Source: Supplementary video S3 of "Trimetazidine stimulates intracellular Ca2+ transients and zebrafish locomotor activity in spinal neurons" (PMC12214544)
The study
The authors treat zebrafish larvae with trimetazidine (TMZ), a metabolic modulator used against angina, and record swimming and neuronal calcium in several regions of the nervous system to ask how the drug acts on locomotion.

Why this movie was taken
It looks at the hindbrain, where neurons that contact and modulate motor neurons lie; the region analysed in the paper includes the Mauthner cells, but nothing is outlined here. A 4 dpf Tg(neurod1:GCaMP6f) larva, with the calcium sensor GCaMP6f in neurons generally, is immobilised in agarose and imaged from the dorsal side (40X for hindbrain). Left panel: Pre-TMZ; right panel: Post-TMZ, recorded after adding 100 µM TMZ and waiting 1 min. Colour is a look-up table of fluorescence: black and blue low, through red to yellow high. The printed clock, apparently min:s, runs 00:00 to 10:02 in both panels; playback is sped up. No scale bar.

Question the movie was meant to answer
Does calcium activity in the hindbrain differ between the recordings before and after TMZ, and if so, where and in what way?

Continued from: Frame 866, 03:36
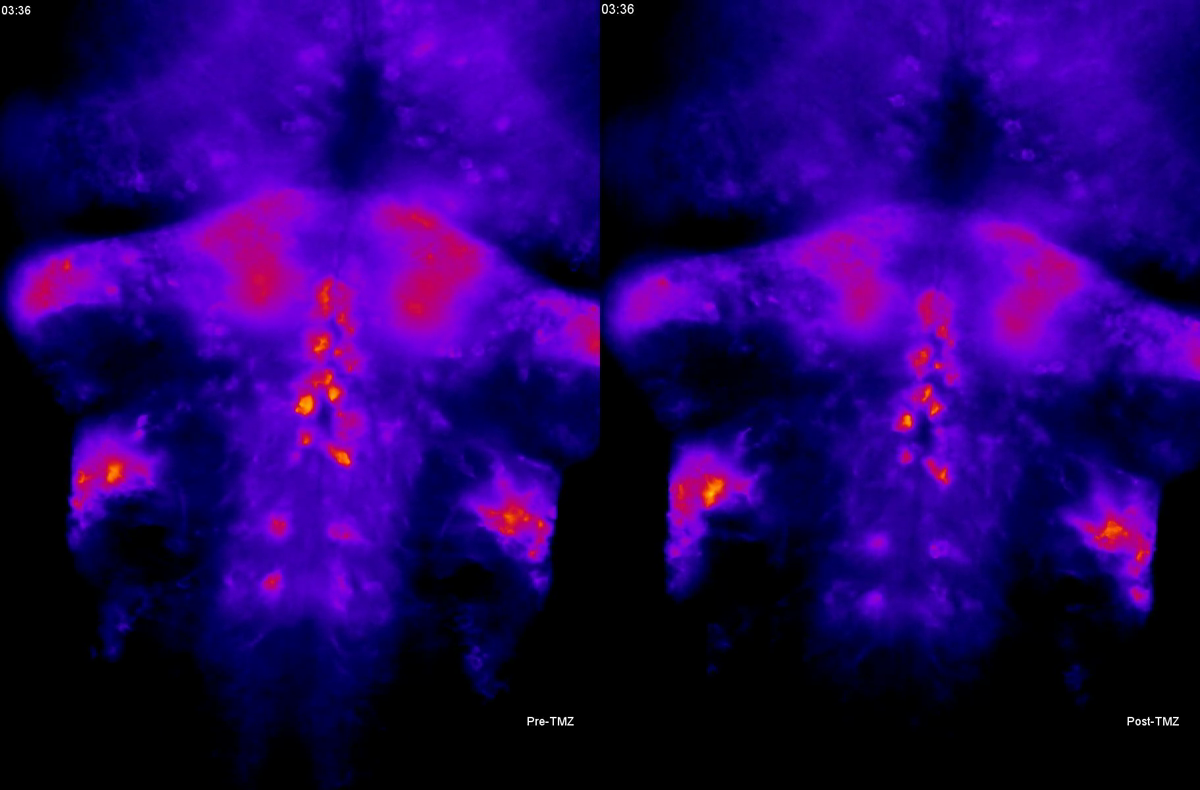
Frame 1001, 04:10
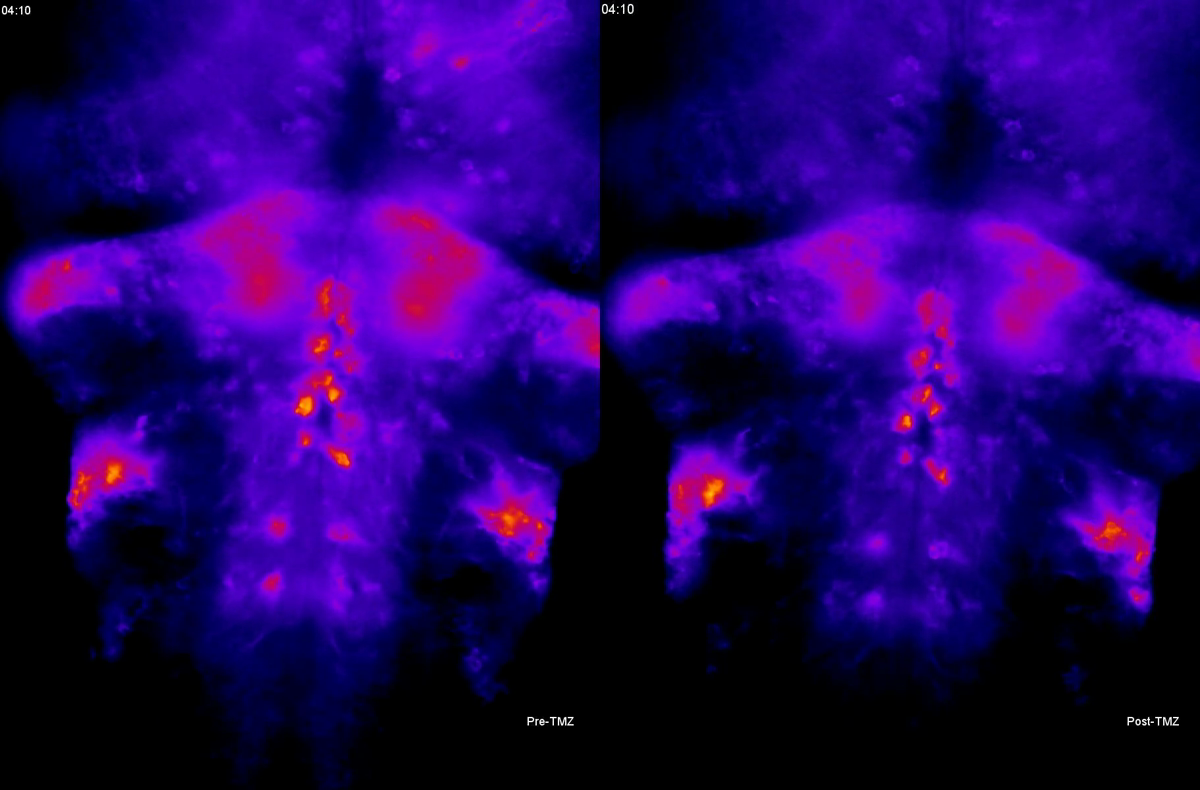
Before TMZ, the hindbrain fires twice and the tectum once. At 03:38 the caudal hindbrain lights up on both sides as the ganglia brighten by about a third; the ganglia are still high at 03:40 and settle over the next several seconds. A second bout at 04:06 to 04:07 is smaller but again spans hindbrain, cerebellum and both ganglia. These spread-out rises, strongest toward the spinal cord, fit motor commands with accompanying sensory activity.

At 04:10 a group of cell-sized spots and streaks in the outer front part of one tectum brightens strongly, while the opposite tectum stays dim and nothing moves. The streaks are probably neurites carrying calcium along with the cell bodies. The same place lit up at 00:12, so this is probably a recurring assembly; in other larvae such tectal assemblies are generated intrinsically and do not require the retina [PMC6021757]. A few cells on the outer edge of one ganglion brighten too, though a shared trigger is only a guess.

After TMZ, both ganglia and the caudal hindbrain have a weaker bout at 03:41, with the ganglia rising by about a tenth. No tectal group fires.

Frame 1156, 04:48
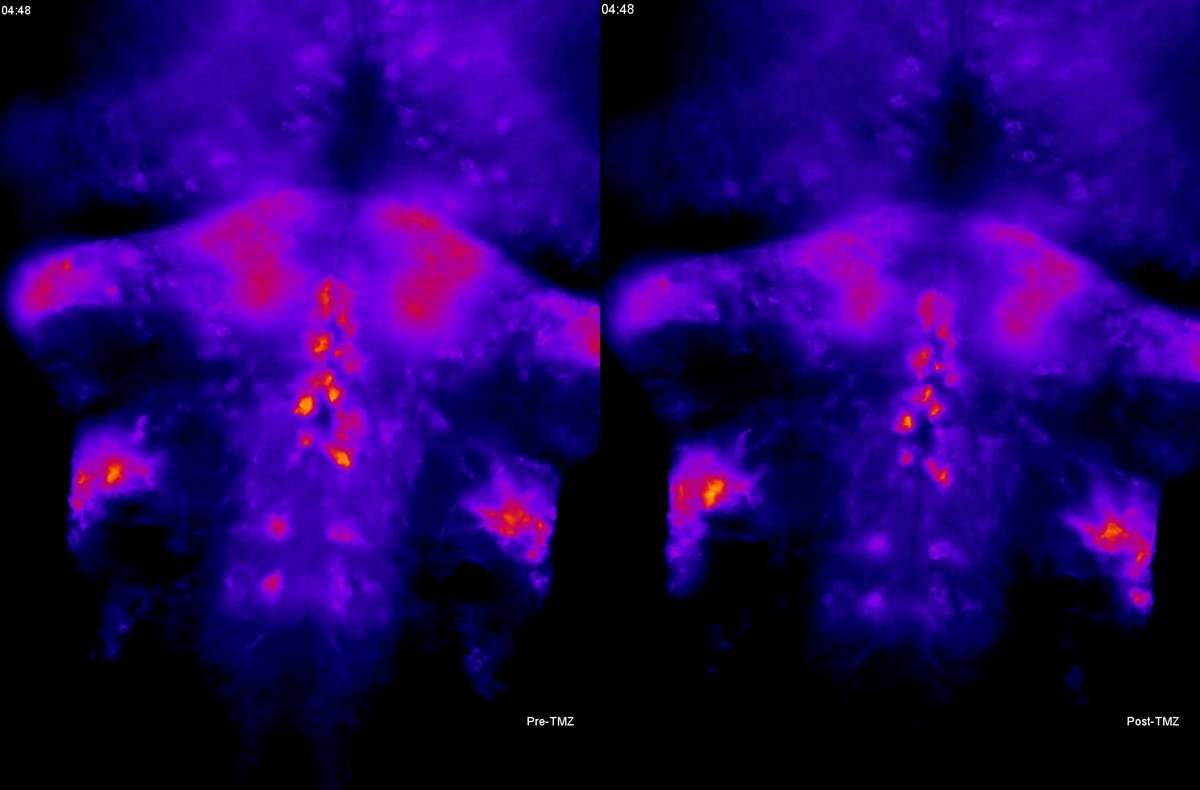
Before TMZ, the active tectal group falls silent within one to two seconds: most of its spots and streaks are gone by 04:11. The rapid fall in place, with no movement of the surrounding tissue, fits a short burst of shared firing followed by calcium clearance. The cells on the outer edge of the ganglion dim over the same period.

A slower process follows in the hindbrain. From about 04:20, neurons near the back of the midline row brighten again, peaking around 04:30 to 04:35 and staying raised to 04:48, while the rest of the row barely changes. The same cells had brightened for tens of seconds around 02:43, so they probably switch between lower and higher firing, on a timescale quite different from the second-long bouts.

After TMZ, both ganglia brighten by several percent at 04:17, with a faint rise in the caudal hindbrain; the signal decays over a few seconds. This is small but both-sided. It shows weak bouts continuing after the drug, alongside the lower cerebellar and caudal baseline.

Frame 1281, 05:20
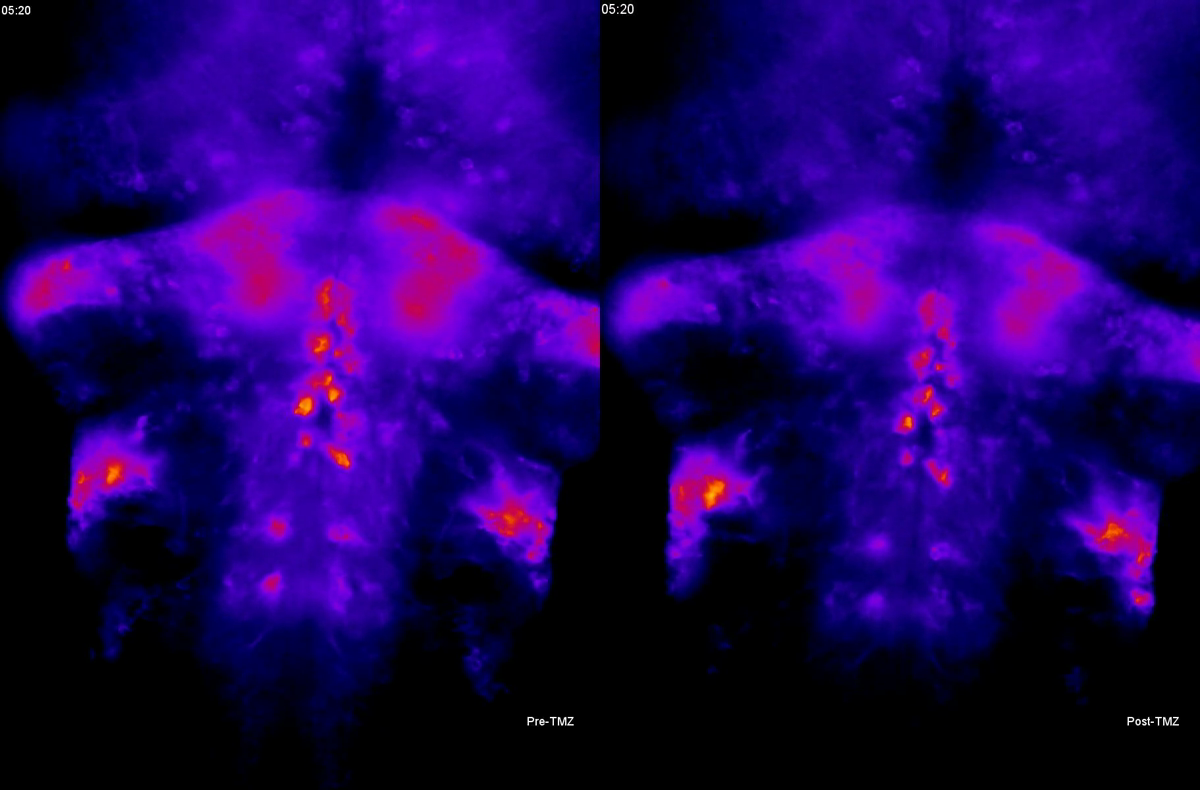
The larva is active in both recordings. Before TMZ, the whole head is smeared at 04:50, so it makes a fast movement in the agarose; the caudal hindbrain is bright at that moment, and both ganglia are still raised at 04:51 before settling. The smear spreads light between neighbours, so the onset order of hindbrain and ganglia cannot be read from it, but the raised ganglia in the sharp images afterwards point to sensory firing during or after the movement.

After TMZ, a small rise at 04:52 leads within about three seconds to one of the drug recording's stronger bouts. At 04:55 the caudal hindbrain brightens on both sides by about half of its low baseline, both ganglia rise by nearly a fifth, and everything decays over several seconds. The tissue stays almost in place, so this is much better explained by neural activity than by focus. Its pattern matches the pre-drug bouts, so the same circuit can still be recruited after the drug.

Before TMZ, the neurons near the back of the midline row that were raised at 04:48 ease back toward rest while their neighbours change less, which fits an episode of sustained firing ending.

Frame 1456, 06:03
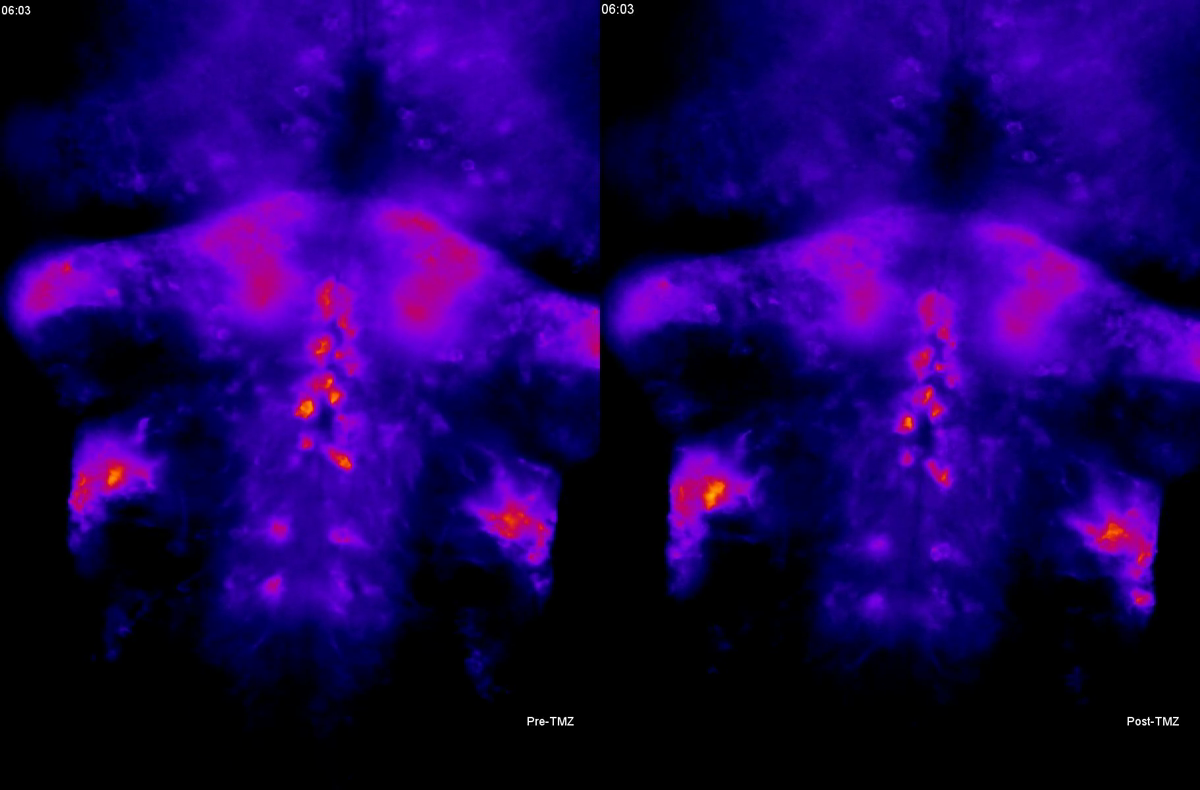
Before TMZ, the hindbrain enters its most active stretch so far, with five bouts in about 40 seconds. At 05:21 the head is smeared by a fast movement, and both ganglia are about a quarter brighter a second later. At 05:31 the ganglia fire strongly with little hindbrain signal. At 05:42 ganglia and hindbrain brighten together, one ganglion more than the other. At 05:53 and 06:02 the order of strength reverses: the caudal hindbrain dominates, most strongly on one side, and the ganglia rise only slightly.

This variety suggests several kinds of event in one circuit: sensory-dominated volleys, and motor-like bouts that can lean to one side. In other larvae, hindbrain populations are laterally selective during left or right swims [PMC3674334], so the one-sided bouts may be turn commands, though no tail is visible here.

Neurons near the back of the midline row rise slowly again between 05:35 and 05:42, and the outer front tectum fires a small patch at 05:28.

After TMZ, only a trace of a rise appears at 06:01. Here the recordings differ clearly, but the earlier post-drug bouts mean that this is a difference in rate and size rather than silence.

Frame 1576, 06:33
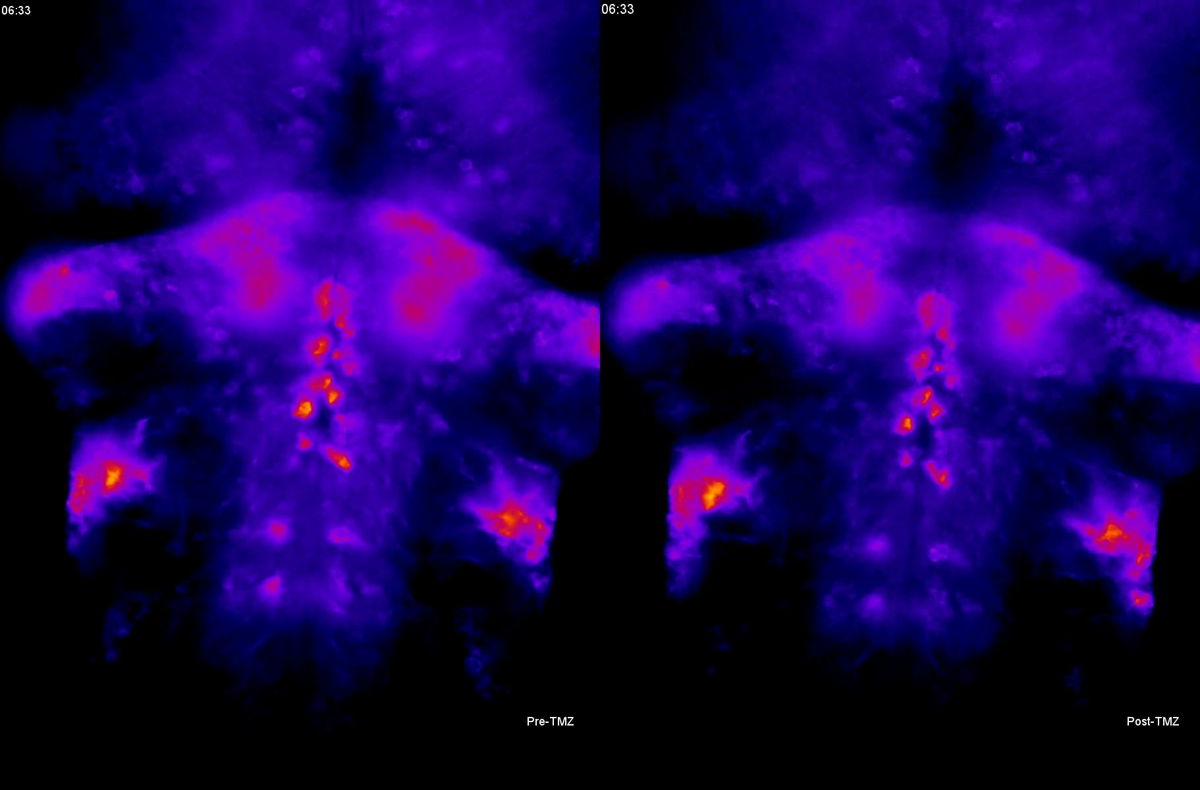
Before TMZ, the bouts continue. At 06:15 both lateral ganglia brighten by about a quarter while the hindbrain barely changes, as in a sensory volley. At 06:32 ganglia and hindbrain brighten together, and the head shifts very slightly sideways, which suggests a small attempted movement. By 06:33 both ganglia are already dimmer than at the peak but still above rest, so the signal is decaying from a burst rather than beginning one. The fall over successive seconds, on both sides, is what calcium clearance predicts and a lasting focal step does not.

After TMZ, a small bout appears at 06:10: the caudal hindbrain and both ganglia rise briefly together, the ganglia by only about 7%. The head shifts by a very small amount at the same time. Activity is therefore present in both recordings, but weaker and rarer after the drug during this interval.

The cerebellum, midline row and caudal clusters continue to dim slowly in both. Since the decline occurs before the drug too, it probably includes bleaching, drift or a general change in state.

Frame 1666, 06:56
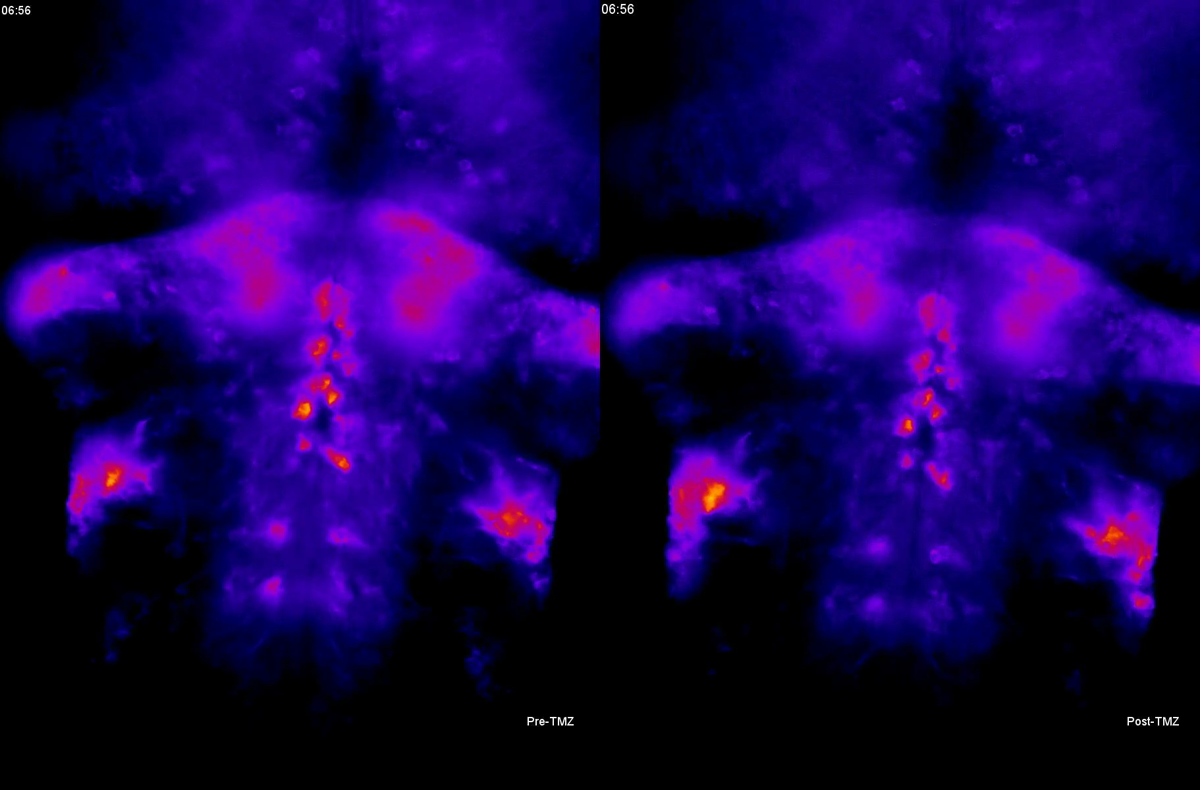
Before TMZ, the ganglia finish settling from their 06:32 burst within a few seconds, and the hindbrain then fires again at 06:53. This bout is strongest in the caudal hindbrain on one side, the opposite side from the 05:53 bout; both ganglia join with a rise of about 15%, and the cerebellum and midline row brighten weakly. The head shifts slightly. A motor command that favours one side, with sensory activity alongside, would produce this pattern; the alternation of the stronger side between bouts argues against a fixed focal tilt as the cause.

Most of the diffuse rise is gone about a second later, as after the earlier bouts, so the caudal circuit fires in short episodes with little lingering calcium.

After TMZ, both ganglia and the hindbrain show only a small step up at 06:47, by about 5% in the ganglia, as the tissue shifts a little. Weak firing and a focal change are both possible. The cerebellar, midline and caudal baselines keep falling slowly, while the ganglia no longer do.

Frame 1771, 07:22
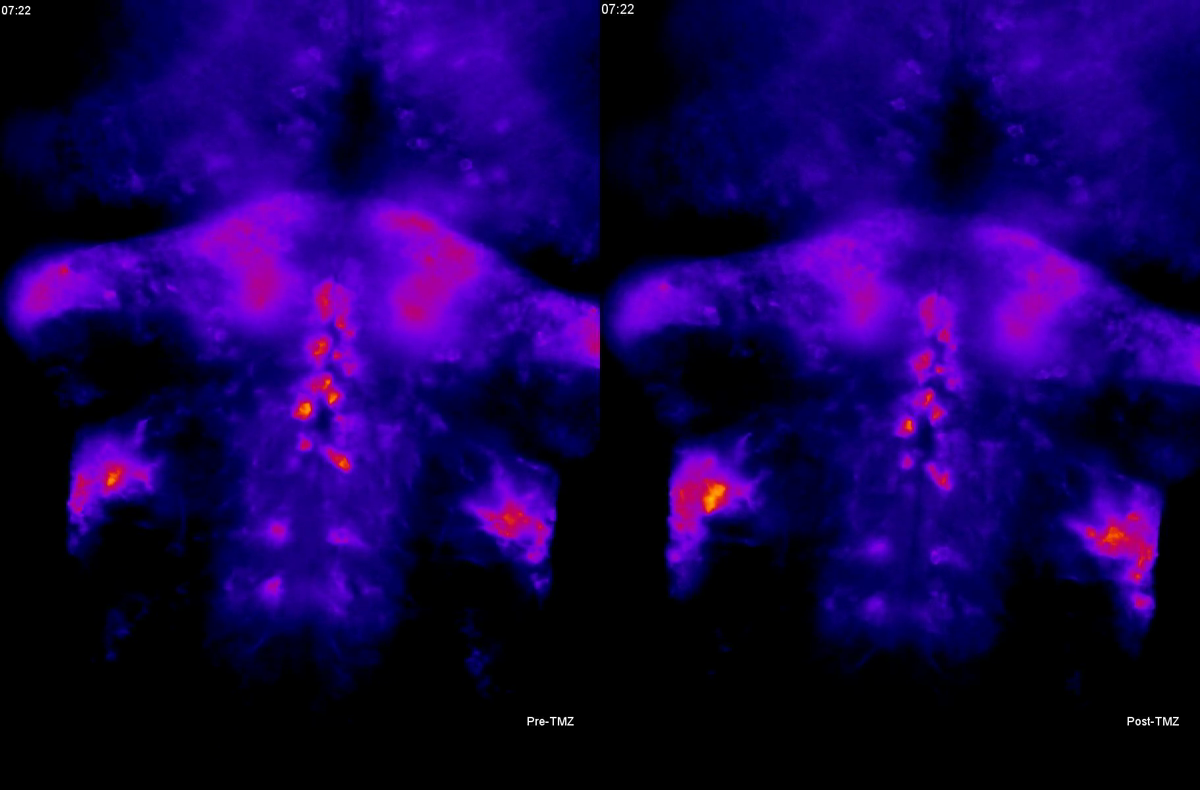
The hindbrain is at rest in both recordings. From just after 06:56 to 07:22 no bout of the ganglia or caudal hindbrain can be seen, and the short rise from 06:53 has cleared. Before TMZ, this is the first pause of nearly 30 seconds after a minute and a half in which bouts came every ten to twenty seconds, so the larva moves between active and quiet spells. Fluctuating arousal would explain that without any change in the circuit itself.

Both lateral ganglia ease down slowly before TMZ, together with the midline row, cerebellum and tectum. After TMZ, midline row, cerebellum and tectum also fade, but the ganglia hold their level. That regional difference argues against a uniform loss of fluorescence. However, the post-drug tissue has slid slightly along the body axis since about 06:40, so a changed focal plane could favour the ganglia as well as a higher resting calcium could.

The shared quiet adds nothing about how the drug affects bout rate.

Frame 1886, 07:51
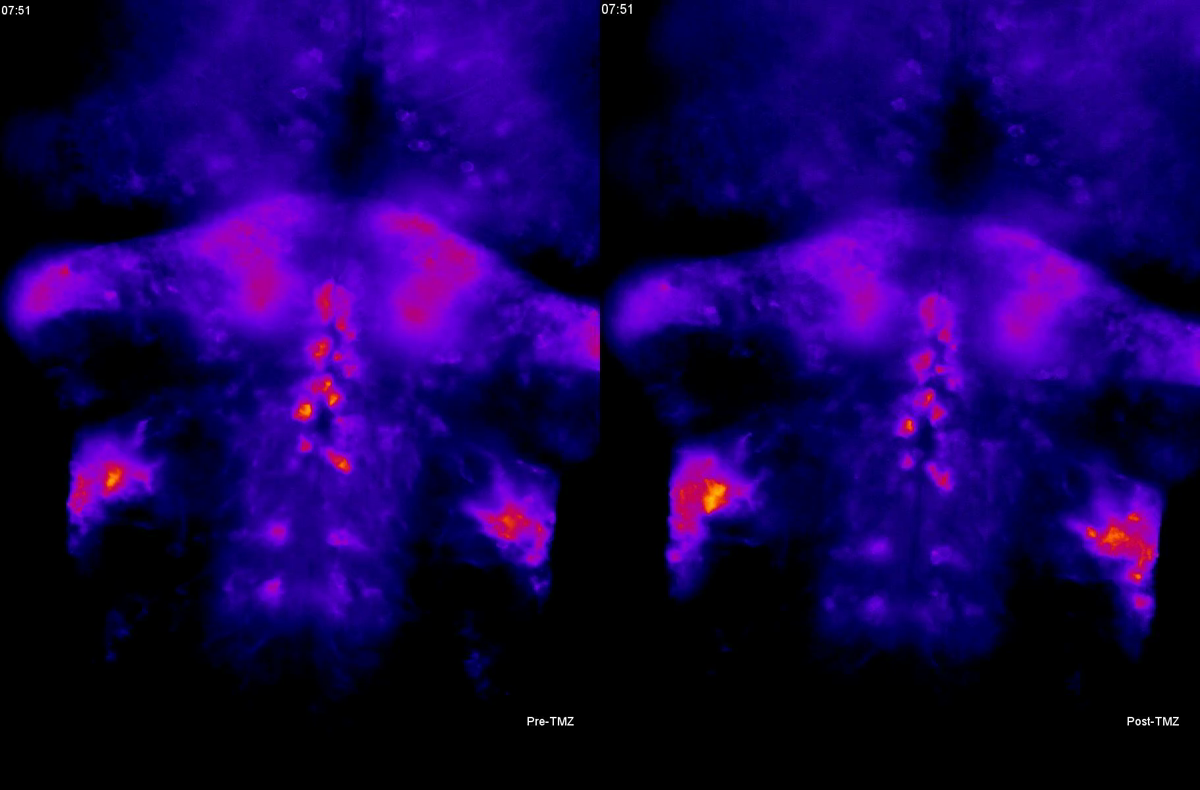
Before TMZ, activity resumes in stages. At 07:23 both ganglia brighten, one by about a quarter, with almost no hindbrain signal; the head moves slightly along the body axis. At 07:27 that ganglion flickers again alone. At 07:47 a small group in the outer front of one tectum fires, in the place seen at 00:12 and 04:10. Then at 07:50 a broader bout lifts both sides of the caudal hindbrain, the midline row and the ganglia, which are already falling by 07:51. The tectal discharge precedes the bout by about two seconds, but one pairing cannot show that it triggers it.

After TMZ, both ganglia make a small step up at 07:23. Between 07:36 and 07:40 the head twitches more than once, the caudal hindbrain rises on both sides, and both ganglia brighten by nearly a tenth. The hindbrain signal decays, while the ganglia stay above their earlier level to 07:51. This could be sustained sensory firing or raised resting calcium after a movement, but the twitches also left the tissue slightly displaced, so more ganglion cells may simply lie in focus. The larva is still attempting to move after the drug.

